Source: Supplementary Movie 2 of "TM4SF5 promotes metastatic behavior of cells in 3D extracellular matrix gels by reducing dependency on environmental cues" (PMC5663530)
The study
The authors embed human cancer cells with or without the membrane protein TM4SF5 in 3D gels of Matrigel and/or collagen I, film them live, and test how TM4SF5, intracellular signalling and the surrounding matrix affect cell behaviour.

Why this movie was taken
It shows SNU449Tp cells, a human hepatocellular carcinoma line made to express TM4SF5 with a retrovirus, embedded as individual cells at higher density in 3D Matrigel. A companion movie shows the control-vector cells (SNU449Cp), which lack TM4SF5. Single panel, greyscale transmitted light (DIC), with no fluorescent marker. One image every 20 min for about 20 h; the printed clock (h:min) runs from 00:00 to 20:40. Kept at 37°C and 5% CO2. Scale bar 100 µm.

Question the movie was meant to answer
How do the shape, movement and arrangement of TM4SF5-expressing cells in 3D Matrigel change over time, if at all?

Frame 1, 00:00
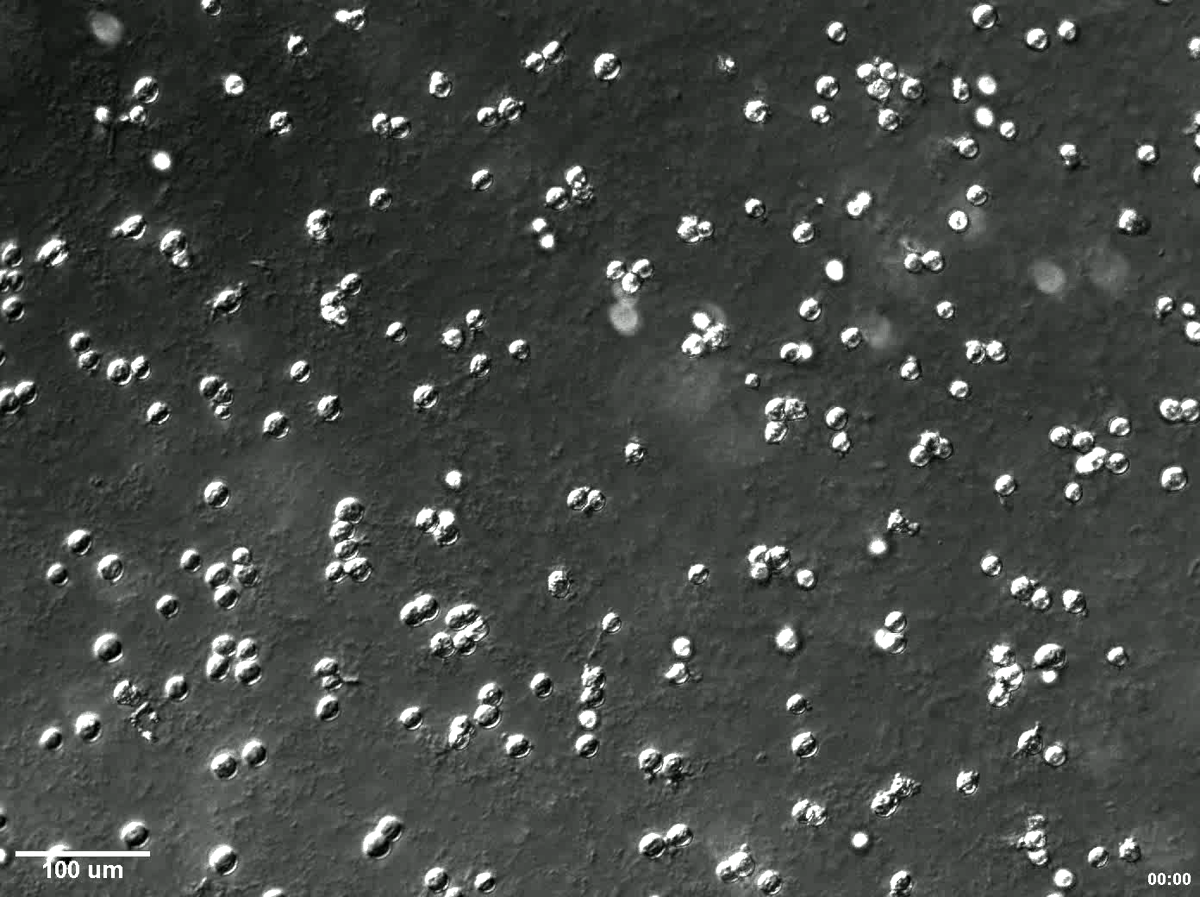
These hepatocellular carcinoma cells have been dispersed and embedded in Matrigel, a basement-membrane gel rich in laminin and collagen IV, and most have not yet visibly polarised. The majority are smooth spheres roughly 15-20 µm across, as expected of cells whose adhesions and actin were dismantled during harvesting. Blurred cells above or below the focal plane show that they are distributed through depth.

To spread or migrate here, a cell must engage the matrix through integrins, build actin protrusions, pull with actomyosin, and squeeze through or degrade the mesh. Contacts with neighbours could compete with that matrix adhesion. TM4SF5, a four-transmembrane protein, is known from other work to associate with integrins and promote FAK and Src signalling, so it could shift this balance. The movie tests whether expressing cells stay apart, invade or assemble; attributing any behaviour to TM4SF5 needs the control-cell movie.

Already, many cells sit singly while others touch in pairs or groups of about three to six. The groups may reflect incomplete dissociation, chance settling or early adhesion; one frame cannot distinguish these. A few cells have short processes, probably early matrix probing, and some have rough, knobbly surfaces that could mean blebbing, early protrusion or damage.

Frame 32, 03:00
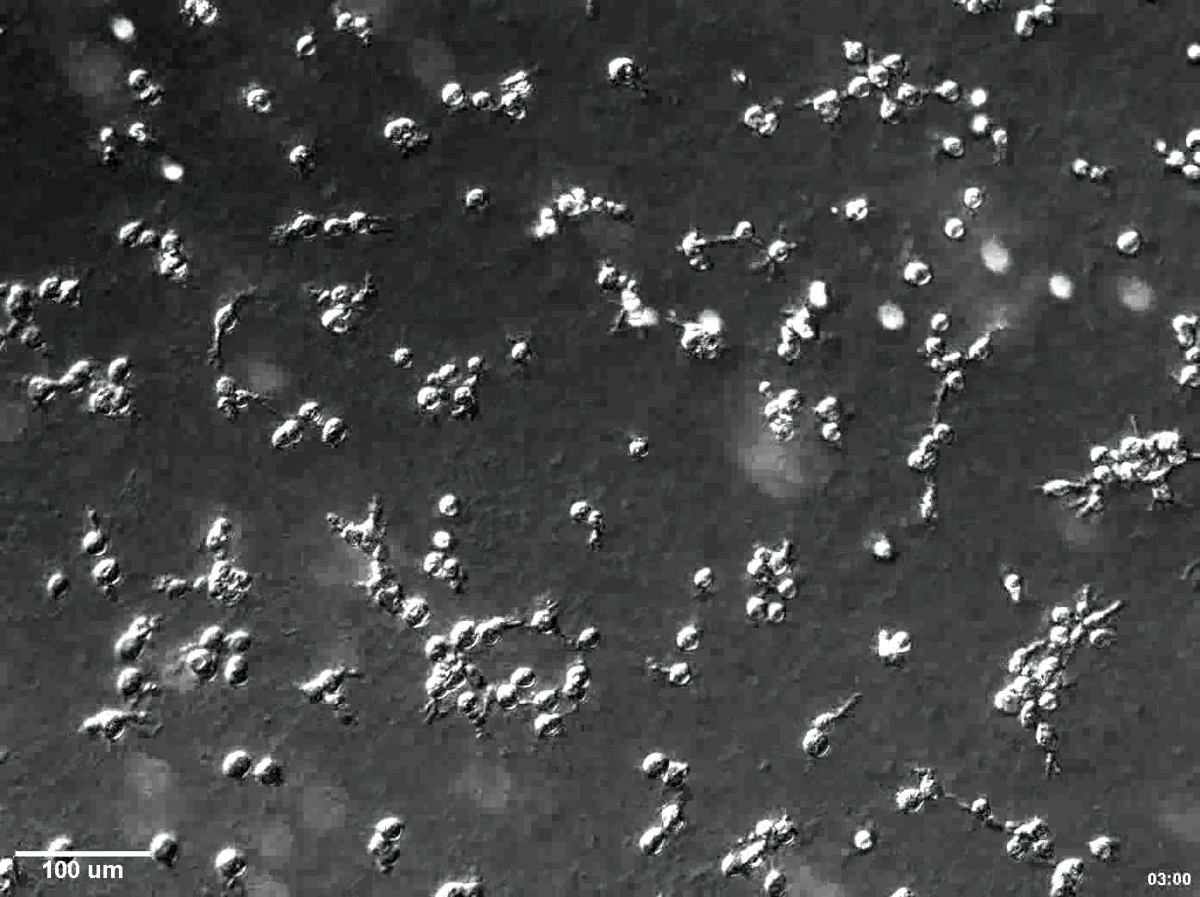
The cells are assembling into multicellular chains and clusters, and within three hours many singles and small groups have become branched strings, compact masses and one loop around a cell-free gap. Existing cells are being gathered, since neighbours visibly close the gaps; division is not needed to explain this.

Protrusion often comes first. Beside one large cluster, a single cell extends a process by 00:40, points it toward the cluster by 01:00 and is joined by 01:40; a nearby pair links on by 02:00. Elsewhere, a thin strand spans two groups from about 01:40 and looks sturdier by 03:00. Many bodies stay rounded, suggesting that actin-rich processes grip matrix or neighbours while actomyosin pulls the bodies in. Cells could find each other by touch, by sensing matrix strain or by soluble cues; DIC cannot separate these.

Some cells remain round and isolated, having barely moved, so simple gel drift does not explain the gathering.

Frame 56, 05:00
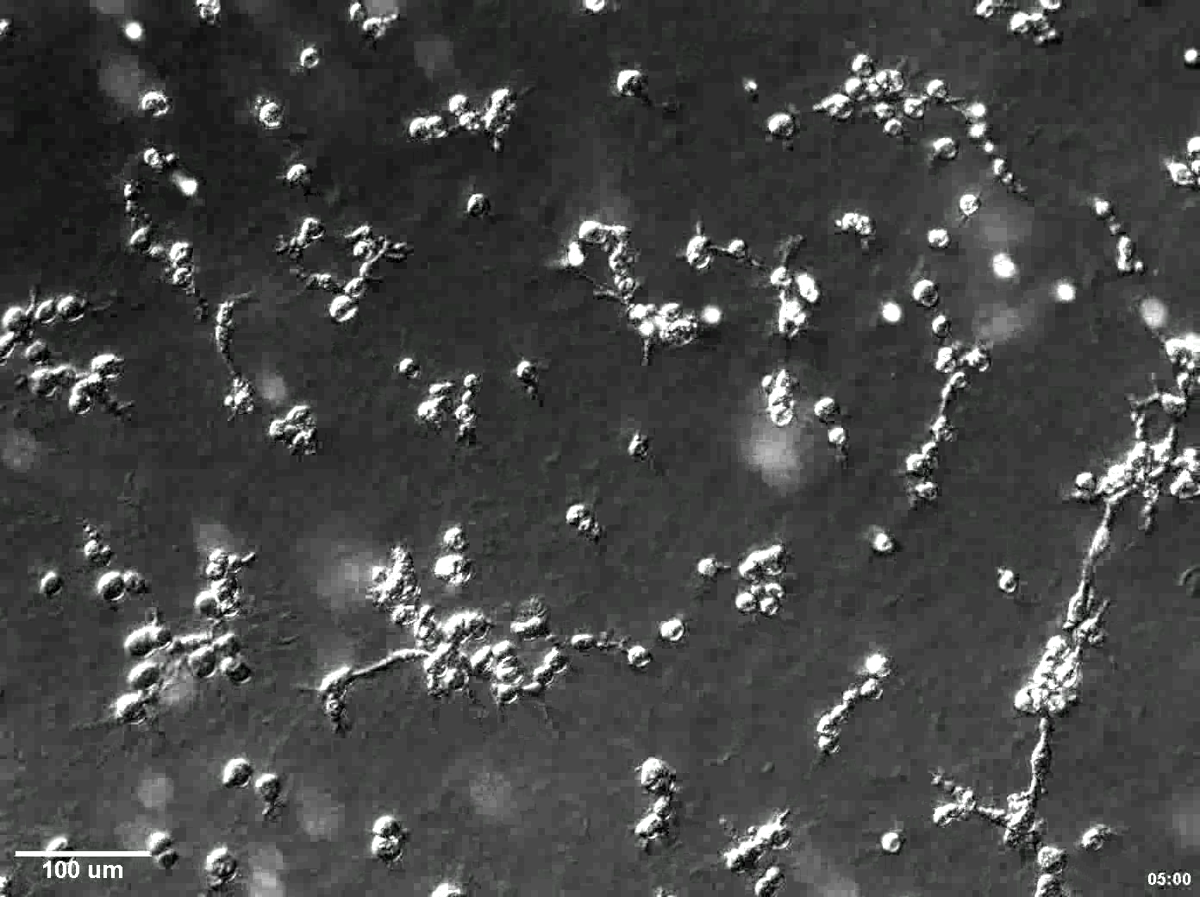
The cells are now joining their clusters into a larger network, with protrusions making the first links and contraction probably tightening them. The two large clusters near one edge were separate at 03:00. The lower one reaches a third group with a thin strand by 04:20. The two large clusters then each send a process toward the other; the tips are close by 04:40 and form one straight cord by 05:00, so both partners build the bridge. Each bare cord is roughly 70-110 µm long, and together they tie the three clusters into a structure more than 250 µm long. Their straightness suggests tension, and the thickening suggests that cell bodies move into the bridges.

Elsewhere, a process from a pair nearly reaches a separate neighbour by 03:20 and forms a robust bridge by 03:40, which draws into a shorter chain of rounder cells by 05:00. The earlier loop has largely closed into a compact mass, which also gains a long link to an outlying cell. These changes fit actomyosin pulling through cell-cell contacts, although aligned matrix could also guide the cords.

Not every protrusion lasts: one isolated pair extends a tail by 04:20 and has largely withdrawn it by 05:00. Contact may therefore stabilise protrusions.

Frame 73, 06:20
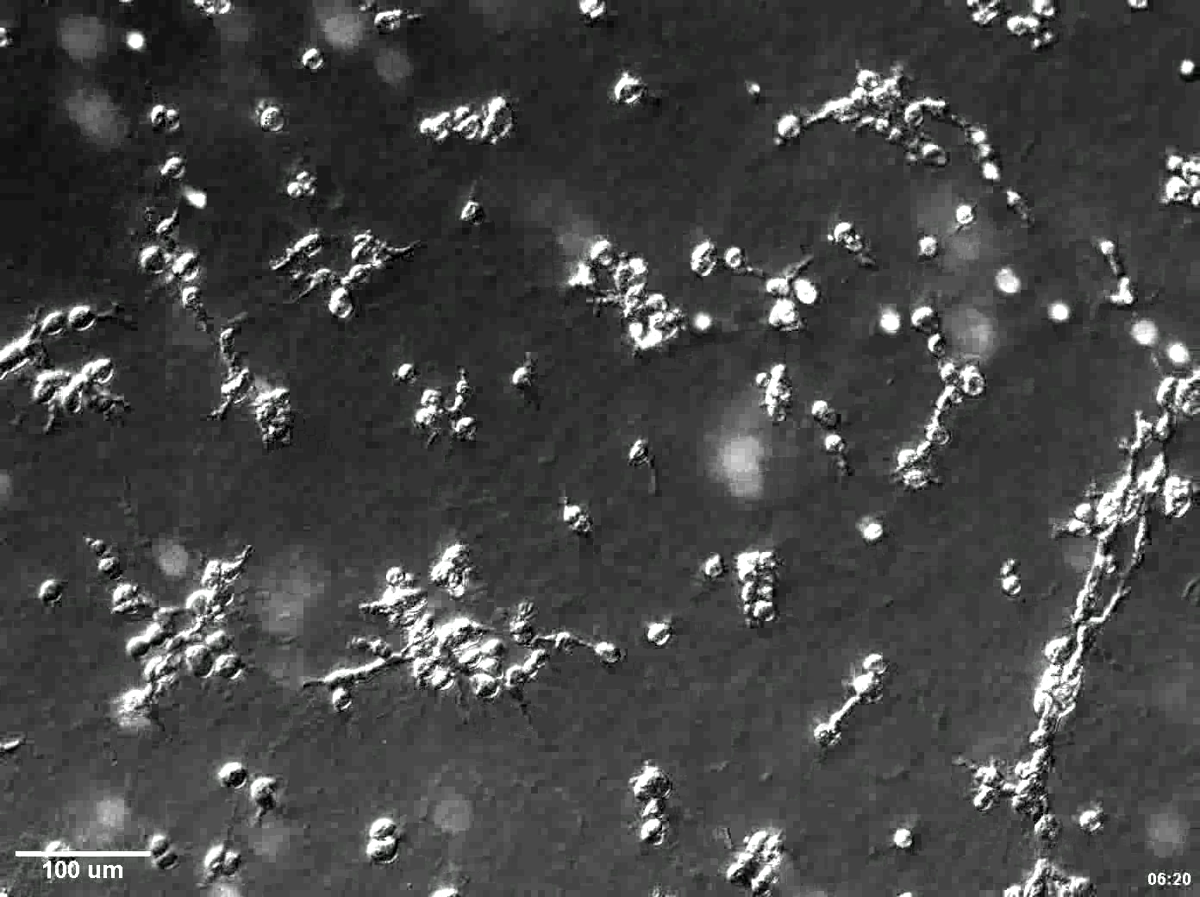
The network is now thickening and tightening its links, with cells both contracting as groups and recruiting along existing cords. Beside the main cord, a second cellular strand appears around 05:40 and is robust by 06:20, so the two large clusters share a double link. Below, the branched third group is drawn toward the middle cluster as its connecting cord shortens. That is the result expected if actomyosin tension passes through cell-cell junctions, though matrix aligned by that pull could also guide cells.

The same tightening occurs elsewhere: a group joins the end of a neighbouring chain, the former loop compacts further, and the scattered arc cluster becomes a more continuous cord.

Contact does not always shorten the gap. Two round cells joined by a fine process from about 05:40 remain apart, and one short chain becomes cells at either end of a thin, straight bridge. Probably both adhesion strength and matrix anchorage determine whether a link closes. Several singles remain rounded, while one isolated cell grows a new tail.

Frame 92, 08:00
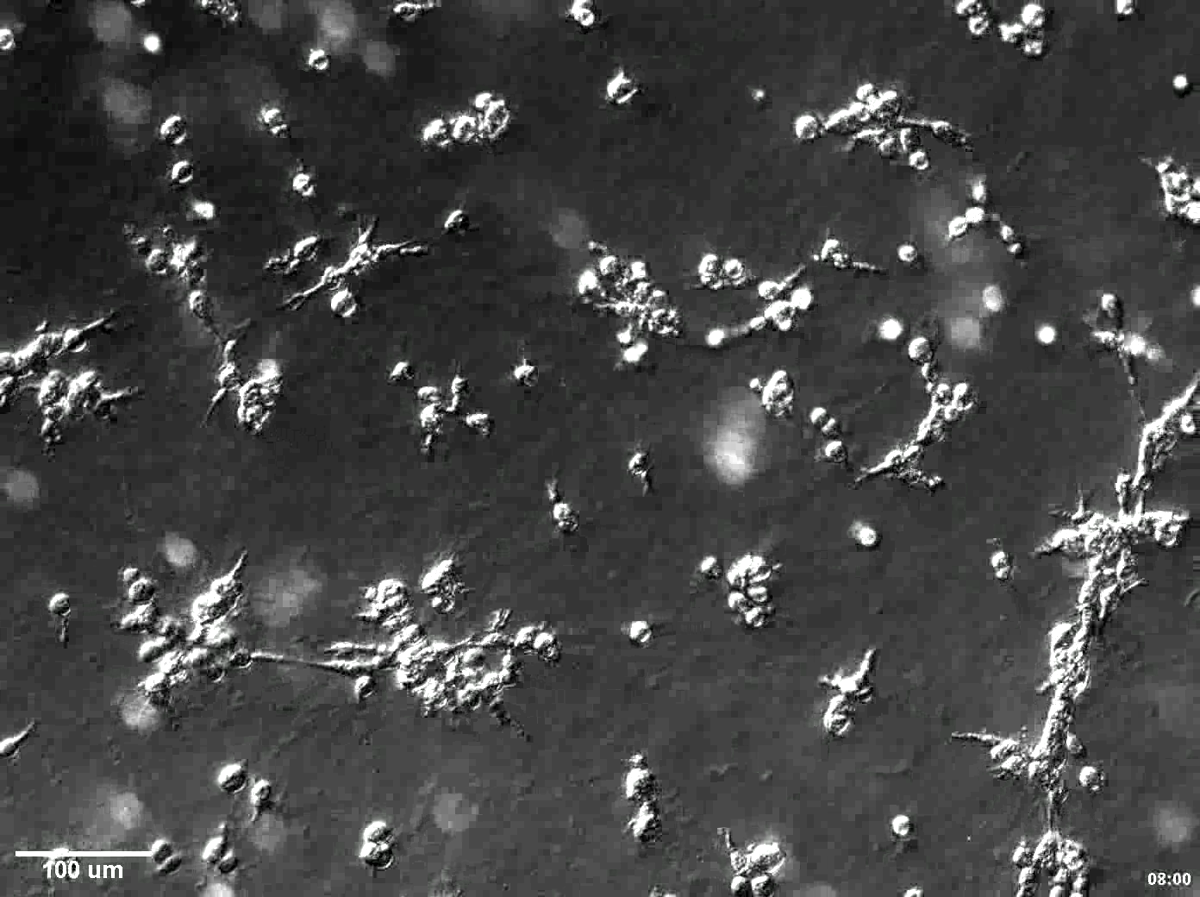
The cells are now linking clusters while also releasing and remaking contacts, so the network grows by rearrangement as well as addition. The middle lower cluster's leading process reaches its neighbour by about 06:40 and becomes a straight bridge by 07:00. It holds to 08:00 with both clusters still well apart, so it probably bears tension against matrix anchorage.

The long arc instead breaks. Its main group draws in, while the cells at its tail detach and join a nearby single cell as a small branched group by 08:00. Contraction may have exceeded the strength of the weakest cell-cell contact.

On the main cord, the paired strands merge into one thicker band. Cells above it gather together and gain a thin link to it, first visible around 07:00.

The isolated pair on a straight bridge, which I cited as resisting closure, collapsed into a compact group by 07:00, so its closure was only delayed. Some round singles still stay put.

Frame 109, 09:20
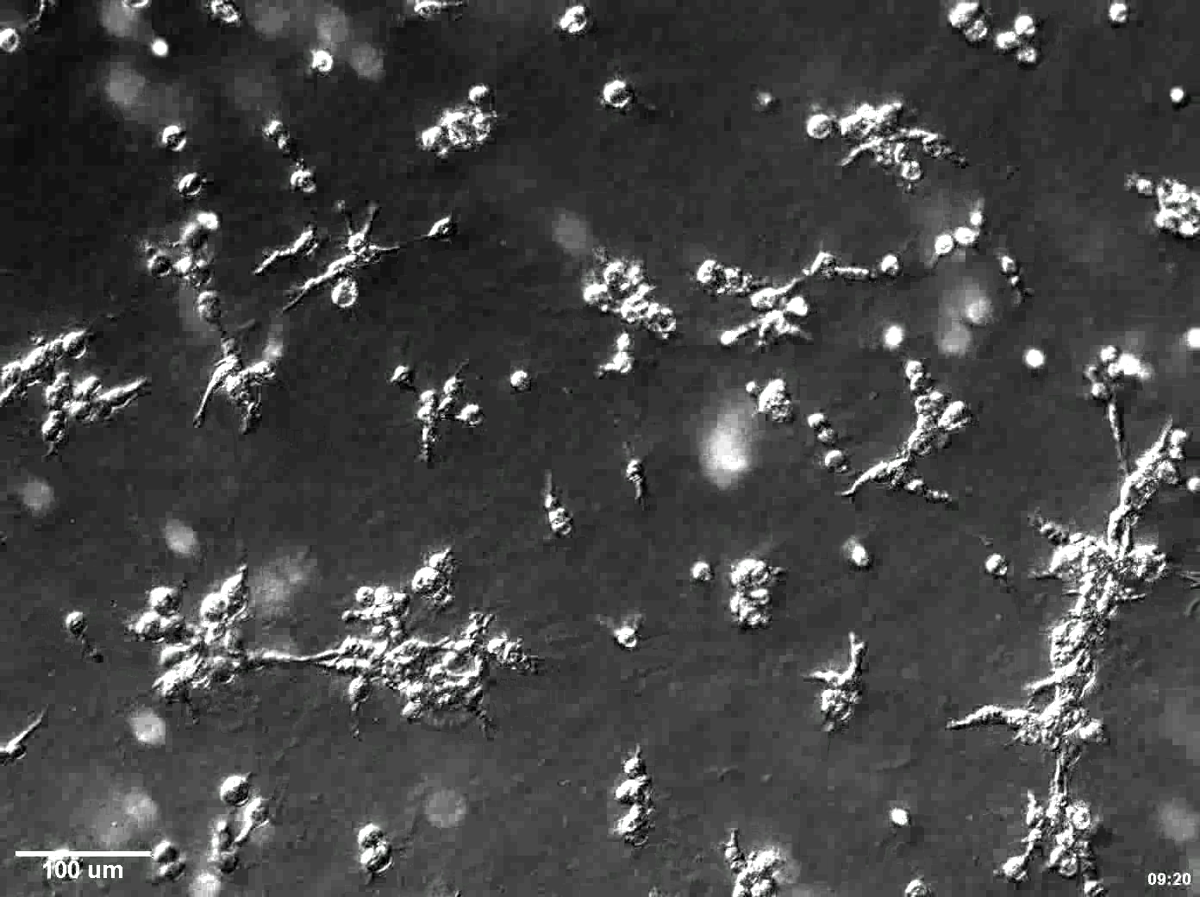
The network is now contracting along its cords, which bring their clusters together. The main cord shortens from both ends: its upper arm and the group tethered above move down, while the cluster at its foot moves up. The middle becomes broader. The tether stays intact and looks thicker, as expected if actomyosin tension passes between joined cells, although deformation of the matrix could contribute. The lower pair of clusters also draws in around its bridge, from about 340 to 315 µm end to end, so whatever resists closure there, perhaps matrix anchorage, slows it but does not prevent it.

Cells keep making new contacts. In the central chain, a neighbouring pair and an outlying cell join to give a longer branched strand, and near the lower edge separate round cells link by 08:40. The small branched group formed from the broken arc has itself split, with one part left behind, probably because those contacts were still weak. Several round singles still remain unrecruited, so assembly is uneven.

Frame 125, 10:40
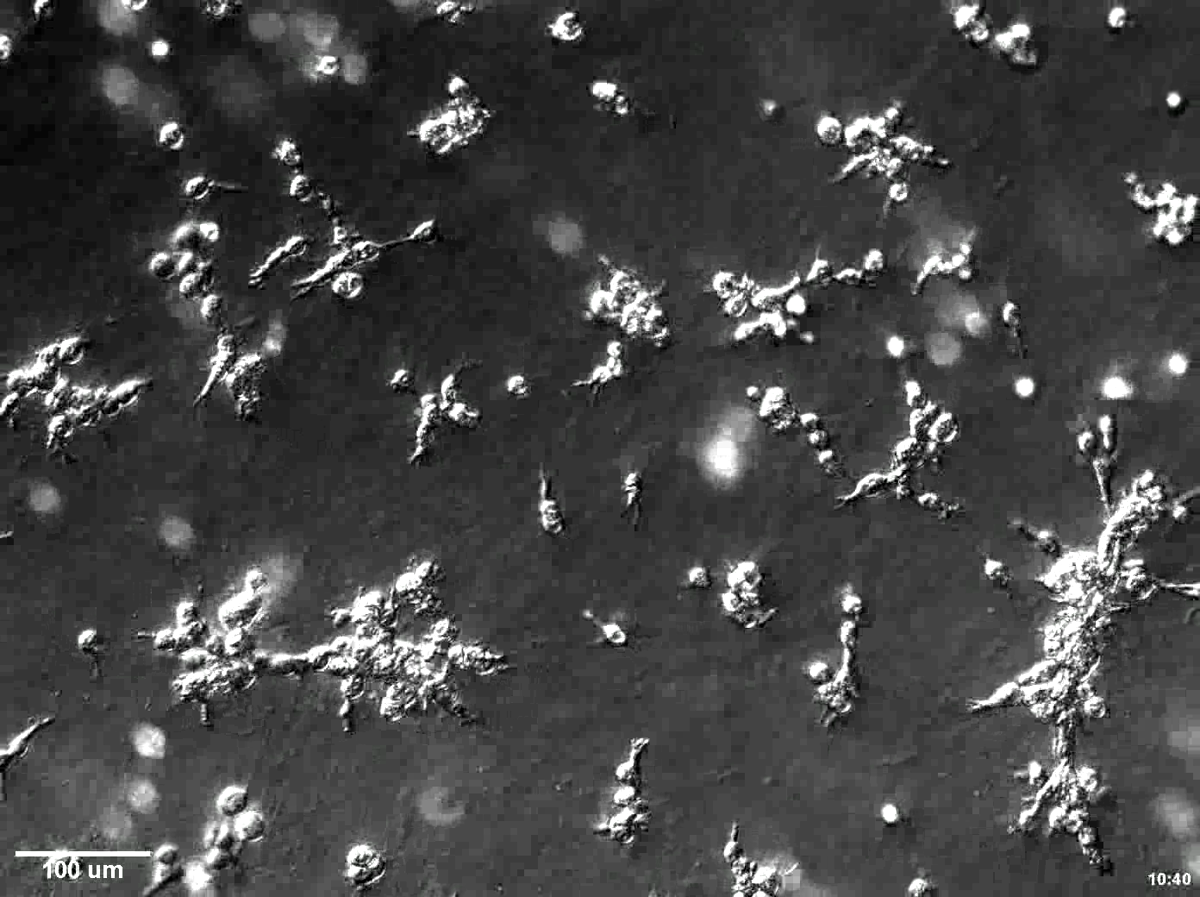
The cells are still both recruiting singles and contracting what they have joined, so the network becomes fewer, thicker strands. Recruitment is clearest in the small cluster beside the main cord. It extends a process toward a lone round cell; that cell is closer by 10:20 and sits at the process tip by 10:40. Both partners contribute, though whether the cell crawled or was pulled is unclear. In the same way, a row of separate round cells closes up and nearly reaches the branched group beside it, and a pair near the upper left becomes a chain running into the star-shaped group.

The bridge between the lower two clusters shortens and fills with cell bodies, and the pair is now about 290 µm end to end, further weakening my idea that matrix anchorage holds them apart. The main cord also becomes more compact, and its tether draws two elongated cells closer while a bright cell is left behind.

One isolated round cell turns from a smooth sphere into a lobed, knobbly body at 10:40. Surface blebbing, early protrusion or division could each look like this, and a single DIC frame cannot separate them.

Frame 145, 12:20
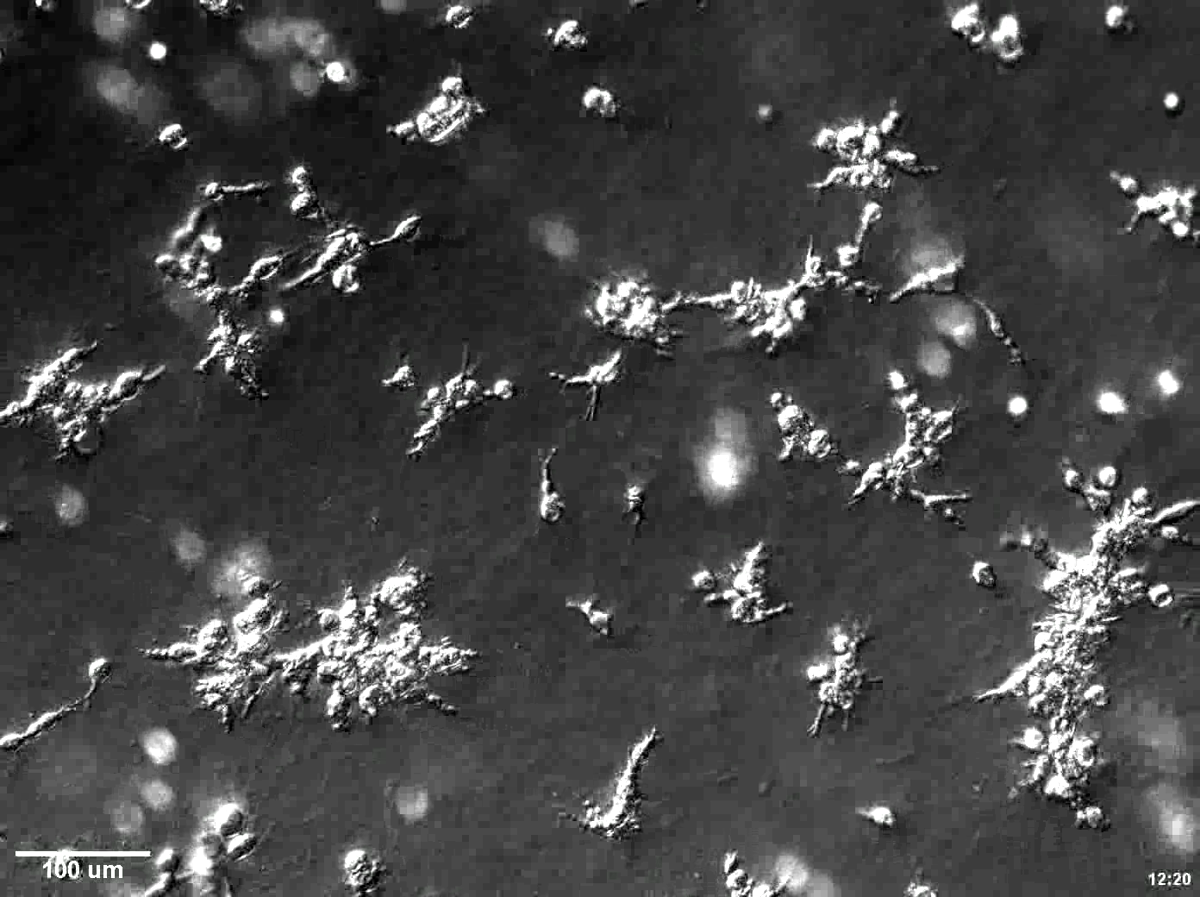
The cells are finishing fusions they began earlier while opening new links. The two lower clusters have drawn together until their bridge is lost within one broad, spiky mass about 260 µm across, so any matrix anchorage only delayed their closure. On the main cord, the tether shortens and its two elongated cells now sit against the cord as rounded bodies, while the foot group is pulled in. The cord now measures about 270 µm against about 340 µm at 10:40, as expected from continuing actomyosin tension. Its upper end also sends a tapered arm outward by 12:00, so protrusion continues while the body contracts.

New contacts still start with processes. The compact central cluster and its branched neighbour join by a thin strand around 11:20 that soon thickens. In the upper left, a spindle cell bridges two groups by 12:00, and near the left edge a tailed single cell links to an elongated cell.

Links also part. The central cluster loses its lower appendage. A cell reaching down from the group left by the broken arc touches the branched group around 11:20; by 12:00 that contact has opened above the cell, which now belongs to the branched group. Competing pulls may decide which contacts survive.

